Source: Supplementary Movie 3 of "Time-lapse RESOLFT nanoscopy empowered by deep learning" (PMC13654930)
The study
The authors work on MoNaLISA, a parallelised form of RESOLFT super-resolution microscopy that scans many foci across living cells, and test deep-learning methods for restoring images taken with less light or fewer scanning steps.

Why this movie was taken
It shows regular MoNaLISA, the comparison for their faster version. Living human U2OS cells (printed "U20S") express rsEGFP2 targeted to the mitochondrial outer membrane (rsEGFP2-Omp25 in the paper, "OMP-rsEFGFP2" on the frames). The single colour, black through blue to cyan, is the intensity of this label. Each image is built up by scanning step by step, so its parts are not all recorded at the same instant. The field of view was reduced to reach 1 Hz, one image per second. The wide view has a 5 µm scale bar; a later view is magnified, with no scale bar visible in the frame checked. The clock is in seconds (0 at the start, 11 in the last usable frame); whether it restarts between views is unsure. White ellipses and text are added by the authors.

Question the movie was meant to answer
How do moving mitochondria appear when recorded by regular scanning at 1 Hz?

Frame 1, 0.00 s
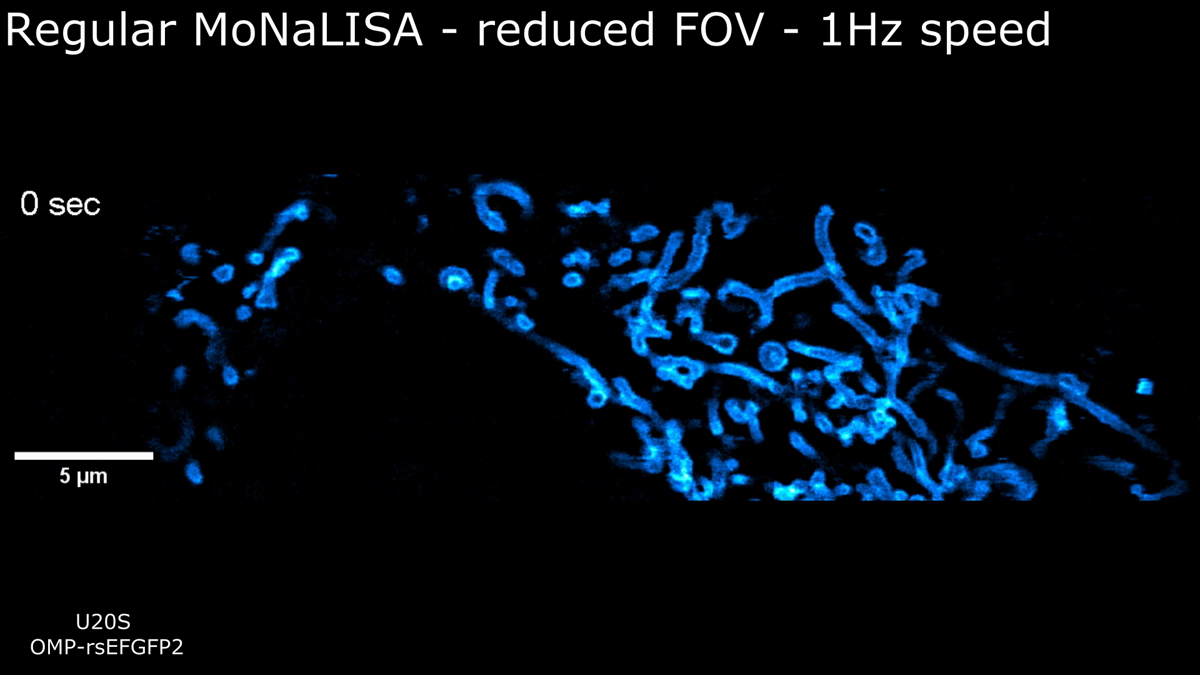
The mitochondria of a living U2OS cell are being followed through their outer membrane, where Omp25's tail anchor holds rsEGFP2 facing the cytosol. Because the label marks the envelope and not the matrix, many tubules appear as two bright edges around a dimmer core, and rounded or end-on organelles appear as rings. From other work, kinesin and dynein pull mitochondria along microtubules through Miro and TRAK adaptors, ER and actin contacts restrain or deform them, and Drp1-driven fission and mitofusin-driven fusion remodel the network.

At this moment the population is mixed: branched and crowded tubules fill one region, short fragments and rings lie scattered beyond it, and one long, thin tubule reaches away from the dense network, probably along a microtubule track. The large mitochondria-free area between the two groups may be the nucleus, which is unlabelled. Fainter stretches probably leave the focal plane. Crossing tubules cannot be told from true junctions in one image.

The experiment asks whether one image per second can keep up with this traffic. Motors can carry mitochondria up to about a micrometre per second, enough to distort an organelle within a single scan; the small isolated, block-like mitochondrion may already show this, but a single frame cannot establish motion.

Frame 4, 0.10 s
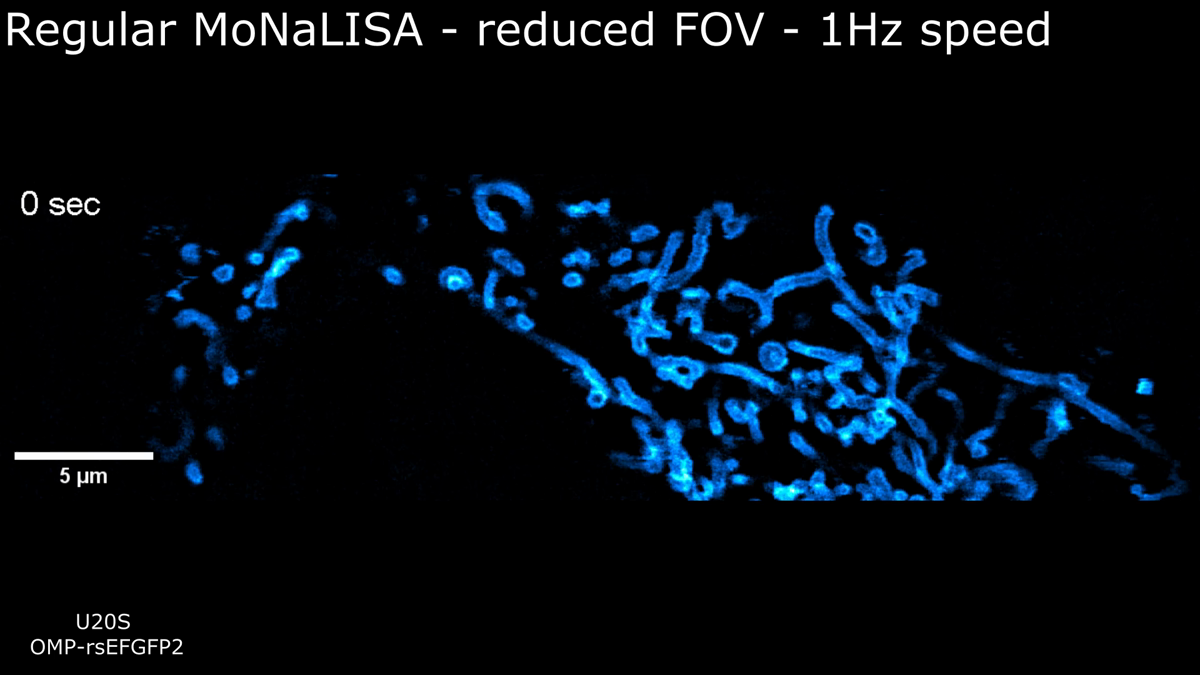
The mitochondria show no change here, and none could be expected: the clock still reads 0 s, so this is the same one-second scan shown again rather than a later moment in the cell. Every tubule, ring and fragment keeps its place and outline, including the curled mitochondrion and the thin tubule bordering the presumed nucleus. That stillness therefore says nothing about whether these organelles are paused, tethered to ER or actin, or being pulled by motors. The block-like isolated mitochondrion also remains unexplained, since an identical image cannot separate movement during the scan from a truly odd shape. The first real test of transport, fission or fusion will come when the clock advances to 1 s.

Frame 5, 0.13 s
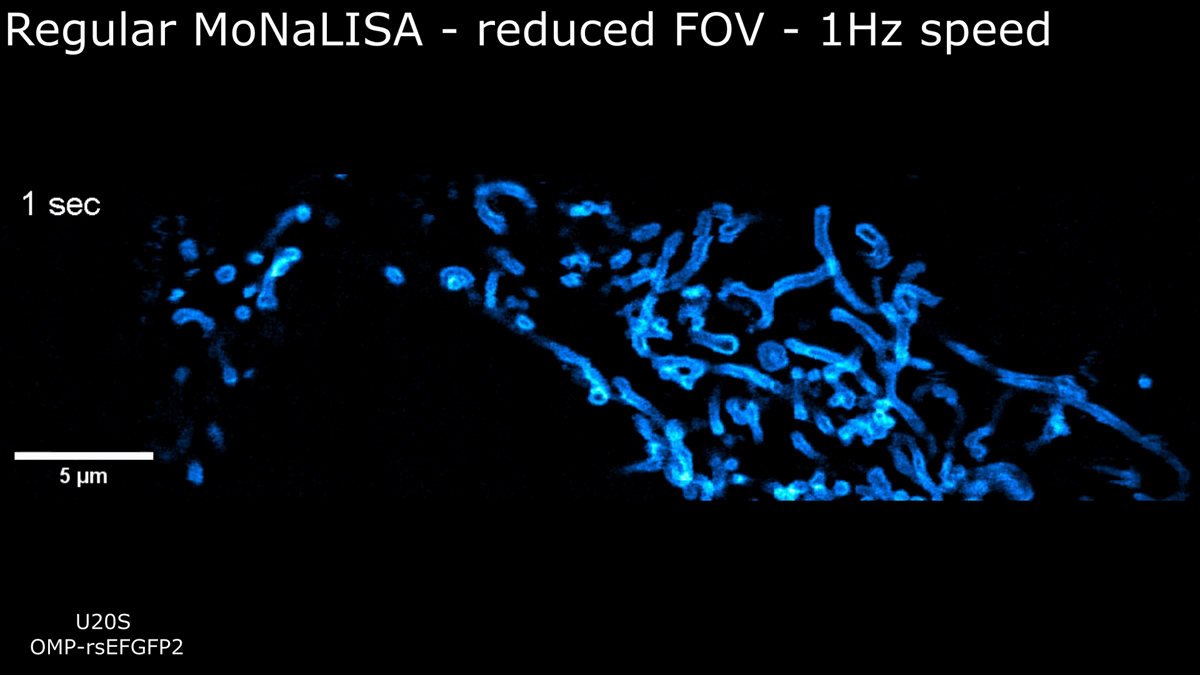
Over this first real second, the mitochondria jostle and flex while most of the network holds its arrangement: the main branch points, the round organelle and the tubule beside the presumed nucleus stay put. Tethering to ER or actin probably limits them, while motor pulling and cytoplasmic fluctuations bend their freer parts.

The clearest change is in the hooked mitochondrion near the network's upper edge. Its shaft is cut straight across and the two parts are offset, and the same line also cuts the curl beside it. One line through two limbs points to movement during the scan, not fission.

Elsewhere, a short side branch on the dense network's upright tubule, barely visible before, is now distinct; it may be extending, or tilting into focus. Below it, a slender mitochondrion's bright end and a neighbouring faint piece now form one arch, by bending or overlap as easily as fusion. The isolated block-like mitochondrion is now a small, compact spot, favouring motion during the earlier scan over a truly odd shape. The long tubule shows a striped stretch, probably for the same reason.

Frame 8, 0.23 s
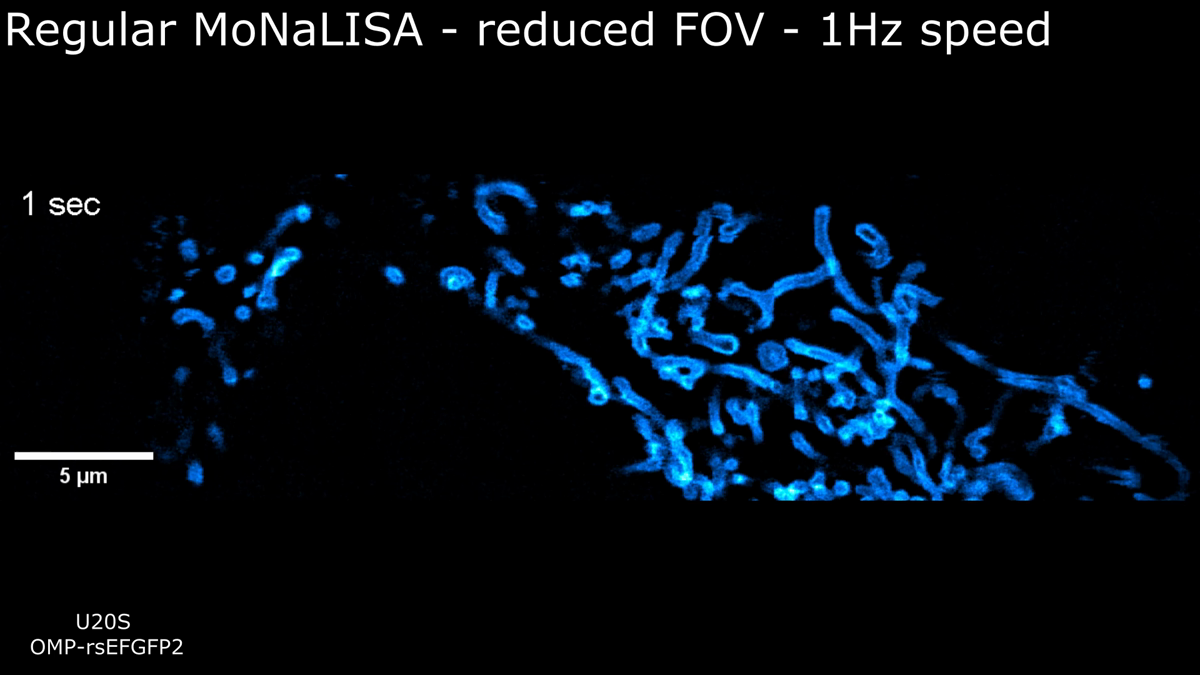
The mitochondria show no change, because the clock still reads 1 s and this is the same scan held on screen; no further time has passed in the cell. The arch below the upright tubule, the side branch, the striped stretch of the long tubule and the compact isolated mitochondrion all keep exactly the same form, so none of the open readings (bending or fusion, extension or tilting into focus, movement during the scan) is strengthened or weakened. Nor does the stillness show that any organelle has paused or is tethered. The scan due at 2 s can help: a true fusion should leave the arch as one continuous outer membrane that moves as a unit, whereas two overlapping mitochondria could slide apart again.

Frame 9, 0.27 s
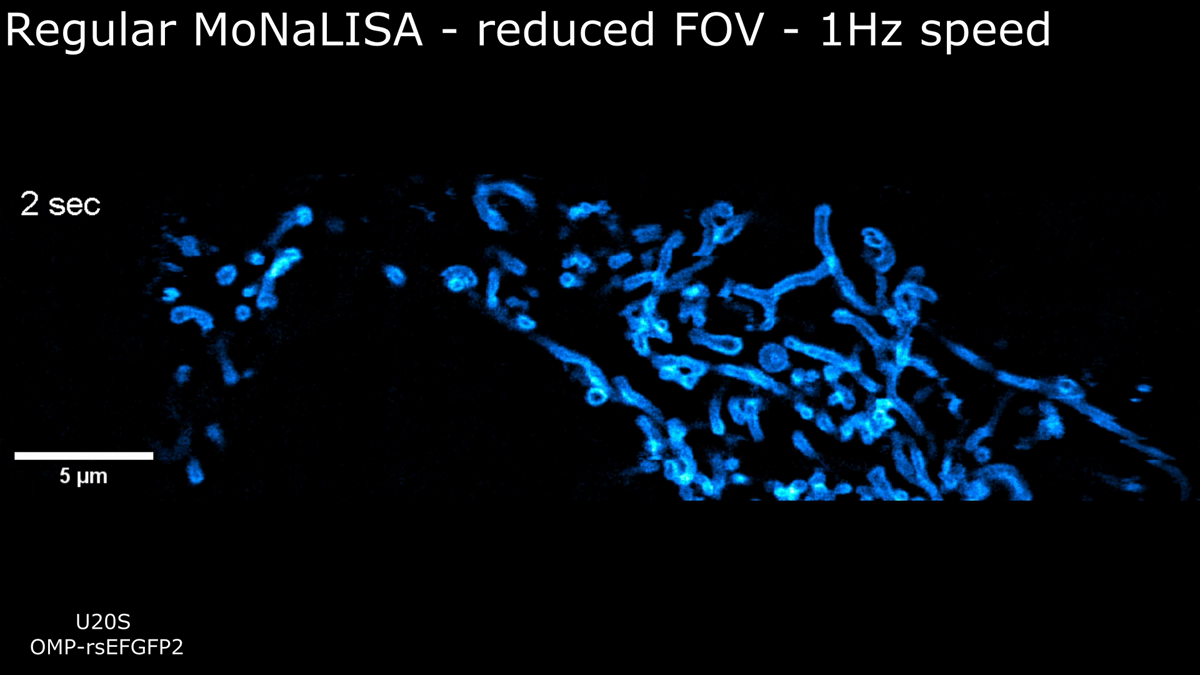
By 2 s the free mitochondrial ends have kept bending and shifting while the branched network and the round organelle hold position, fitting motors and cytoplasmic forces acting on a partly anchored network. The hooked mitochondrion has curled into a loop around a dark gap, and its shaft is again cut straight across but in a new place. A break that jumps between scans fits a swinging shaft, not fission.

The arch has not lasted: its bright end and a faint piece now lie apart and its descending limb has faded, so overlap or bending is more likely than fusion, although tilting out of focus could also separate them. The neighbouring side branch has lengthened and curved toward that bright piece, but no continuous outer membrane joins them.

The long tubule's striped stretch is smooth again, supporting movement rather than division; its far end is now stepped, as if pulled sideways during the scan. The isolated compact mitochondrion has become faint and broken, probably moving again. In the periphery, a small V-shaped mitochondrion now looks like a rod with a round piece at its end, but outer-membrane signal still joins the two, so this is not fission.

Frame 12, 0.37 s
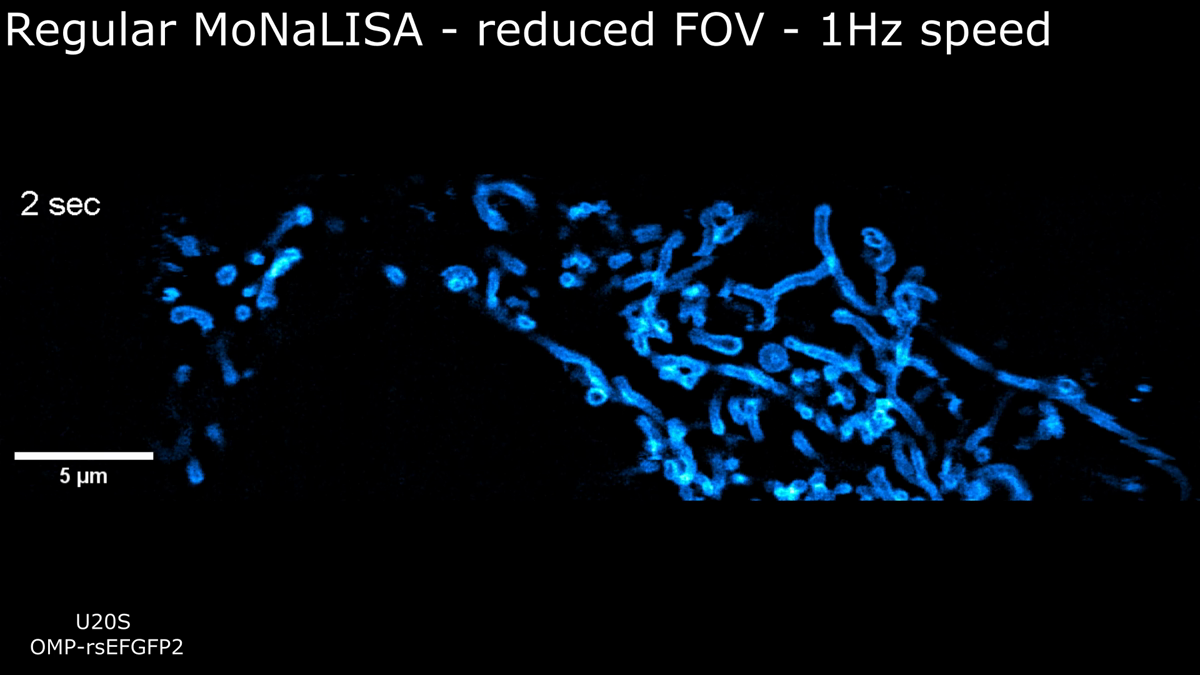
The mitochondria show no change, because the clock still reads 2 s and the same scan is being held; no further time has passed in the cell. The separated pieces of the former arch, the curved side branch and the faint isolated mitochondrion are identical to before, so neither fusion nor fission gains or loses support, and the stillness does not mean that the organelles have paused.

Within this one scan, the long tubule does differ along its length: its outer membrane is smooth through the ring-like swelling but becomes stepped toward the far end. The distal part was therefore probably swinging sideways while the part nearer the network stayed steadier, as expected if the tubule is held along its inner stretch and is freer, or pulled by motors, at its tip. The 3 s scan can test this by showing whether the tip has shifted while the swelling stays put.

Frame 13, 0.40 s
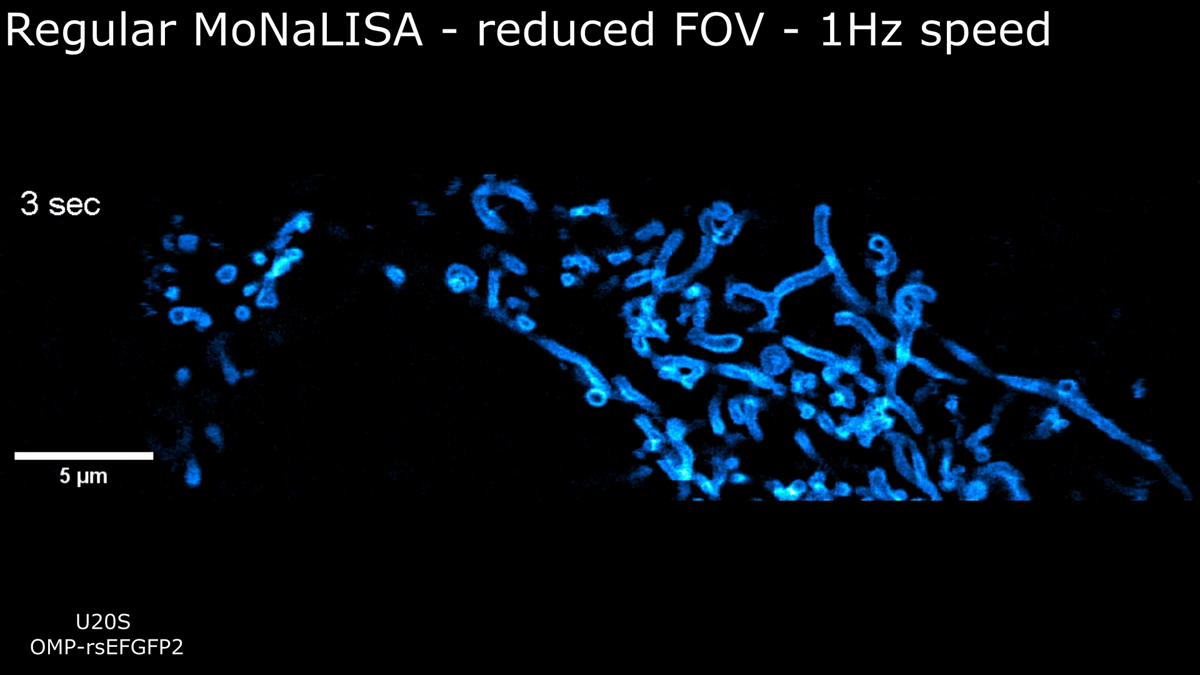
The mitochondria keep moving mainly at their free ends, while the branch points and the round organelle stay nearly fixed, as expected of a partly anchored network. The long tubule bears out the earlier prediction: its tip is now almost smooth where it was stepped, and the ring-like swelling has barely moved, so the steps came from sideways movement during the scan.

A thin, tapering branch from the bright junction in the dense network now reaches about 1 µm farther toward the periphery. Motors could pull out a membrane tip at this speed, but tilting into focus would look similar.

The hooked mitochondrion's shaft, cut off abruptly at 2 s, now runs smoothly from its base up to the loop. This is an intact organelle no longer distorted by motion rather than a new fusion. The curled mitochondrion near the network's upper edge now ends in a rounder ring, probably by twisting or curling. No fission or fusion is established.

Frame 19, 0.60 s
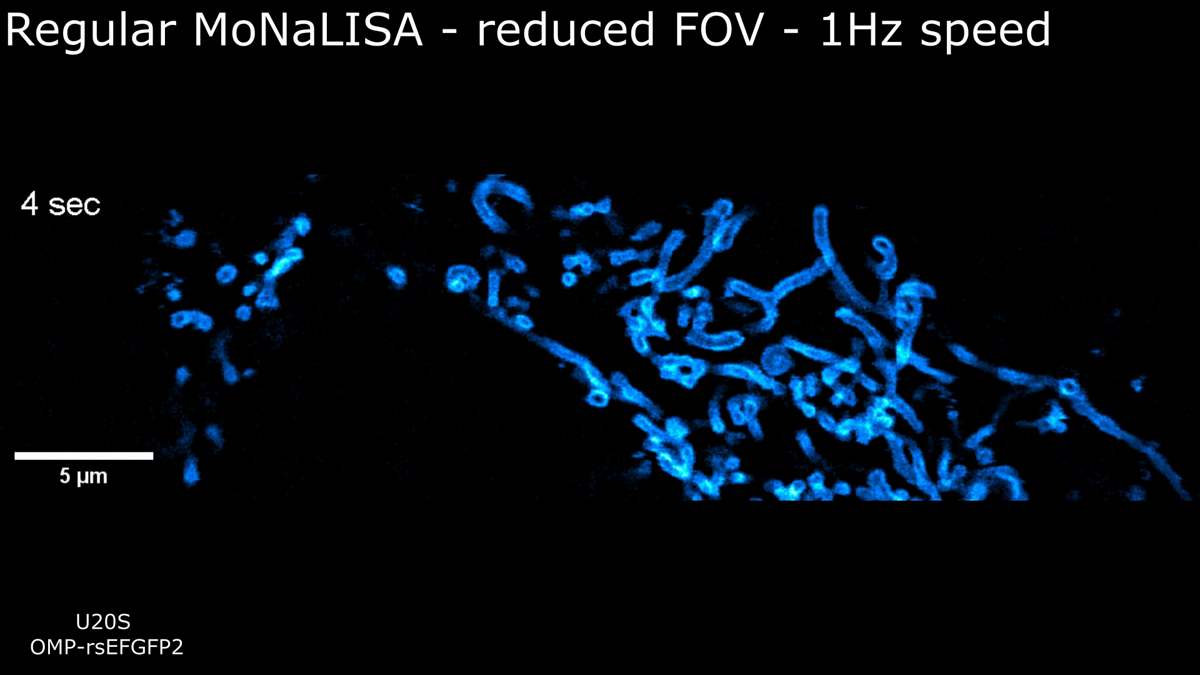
Between 3 and 4 s the mitochondria mostly change shape rather than travel: loose ends curl and uncurl while junctions, the round organelle and the long tubule's swelling stay nearly fixed. The hooked mitochondrion's ring has opened into two limbs lying side by side, probably a loop folding over, although a second overlapping tubule is possible. The curled mitochondrion's closed ring is now an open hook, and the branched tubule's bent side arm has straightened. Such quick reversals fit twisting of flexible membranes by motors and cytoplasmic forces better than fission or fusion.

The tapering branch from the bright junction has lost its faint tip and ends more bluntly, so its earlier reach was not sustained; tilting in and out of focus or a brief tug remains likely. A faint thread, already present in the first scan, runs from near the long tubule toward a small mitochondrion below and now reaches close to the swelling. It may be a thin membrane tether, but continuity is unproven. Between them and the network, a small fragment is broken into stripes, probably because it moved during the scan.

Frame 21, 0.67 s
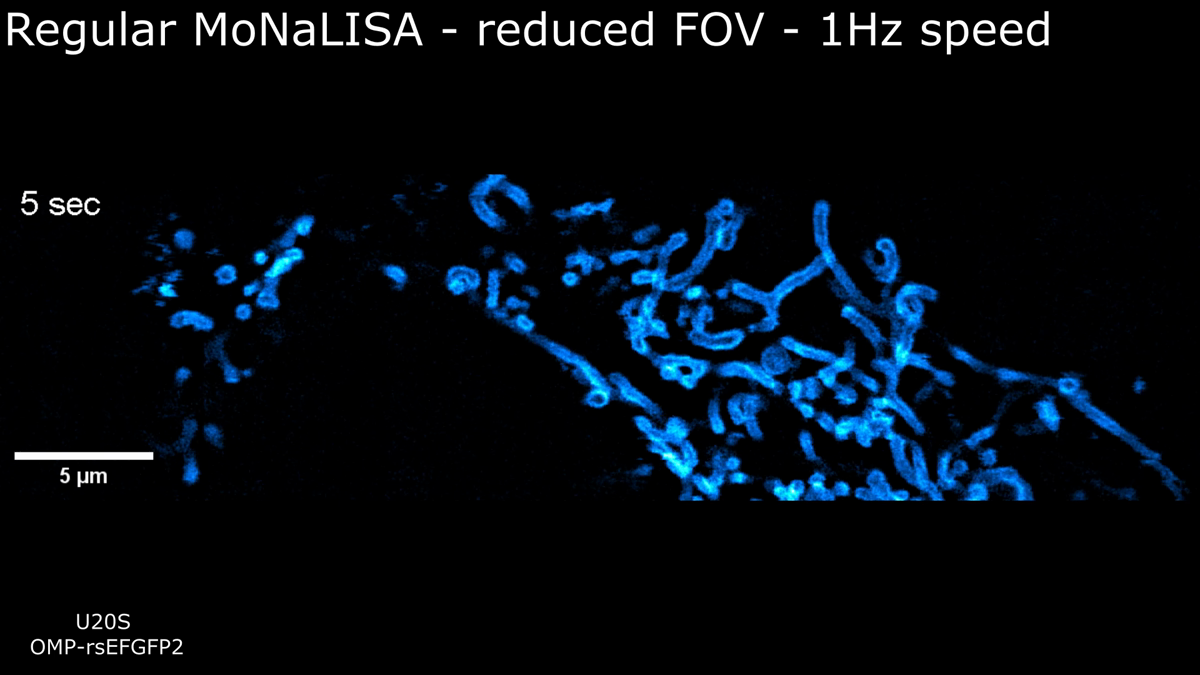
The mitochondria again mostly change shape in place between 4 and 5 s: the main branch points, the round organelle and the long tubule's swelling hold, while loose ends and small organelles move, as expected of a partly anchored network.

The small mitochondrion below the swelling, spiky at 4 s, is now a smoother, compact body, so its spikes probably came from movement during that scan. The hooked mitochondrion's two limbs have drawn together again around a small ring at the tip, which favours one flexing loop over a separate tubule. The branched tubule's lower arm has swung toward the neighbouring curved tubule and nearly touches it, but a brief approach does not show fusion.

The faint thread from near the swelling still leads to the small rod-like mitochondrion, which strengthens the case for a real thin membrane extension. At the rod's other end, the round piece that was still joined at 4 s now stands apart with only dim signal between them. This could be fission, but a thin neck or one leaving focus would look similar. The long tubule's tip looks ragged again, so it is probably still swinging.

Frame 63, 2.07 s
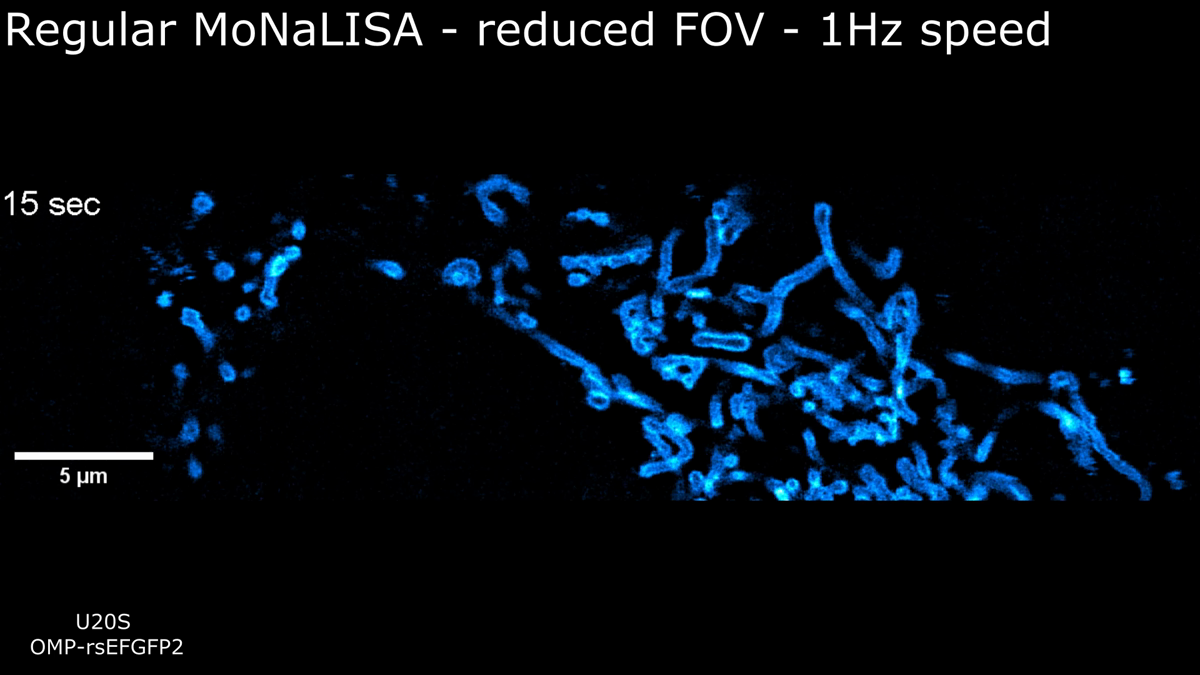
Over these ten seconds the main branch points hold, but the peripheral mitochondria rearrange by micrometres. The long tubule's distal part swings inward by 1-1.6 µm. Its ring-like swelling opens into an arch around 10-12 s, then tightens, so it is probably a flexible loop. Inward of the swelling the outer-membrane signal fades to background between 9 and 12 s and only a faint link returns by 15 s, so the tubule has either divided there or keeps a neck too thin or too far out of focus to see. The small mitochondrion below approaches and from about 12 s lies against the distal tubule; the bright overlap could be crossing or contact, and fusion is unproven.

The tapering branch of the dense network lengthens from about 2 to 3 µm by 8 s, as the striped fragment ahead of it lines up with its tip and no gap remains between them. That could be fusion, end-to-end overlap, or one tubule coming into focus. By 15 s it is stepped, probably from movement during the scan. The faint thread now seems to lead to the small mitochondrion. In the network's interior, a curved mitochondrion straightens into a rod with a closed outer membrane, while the curled one stays partly uncurled.

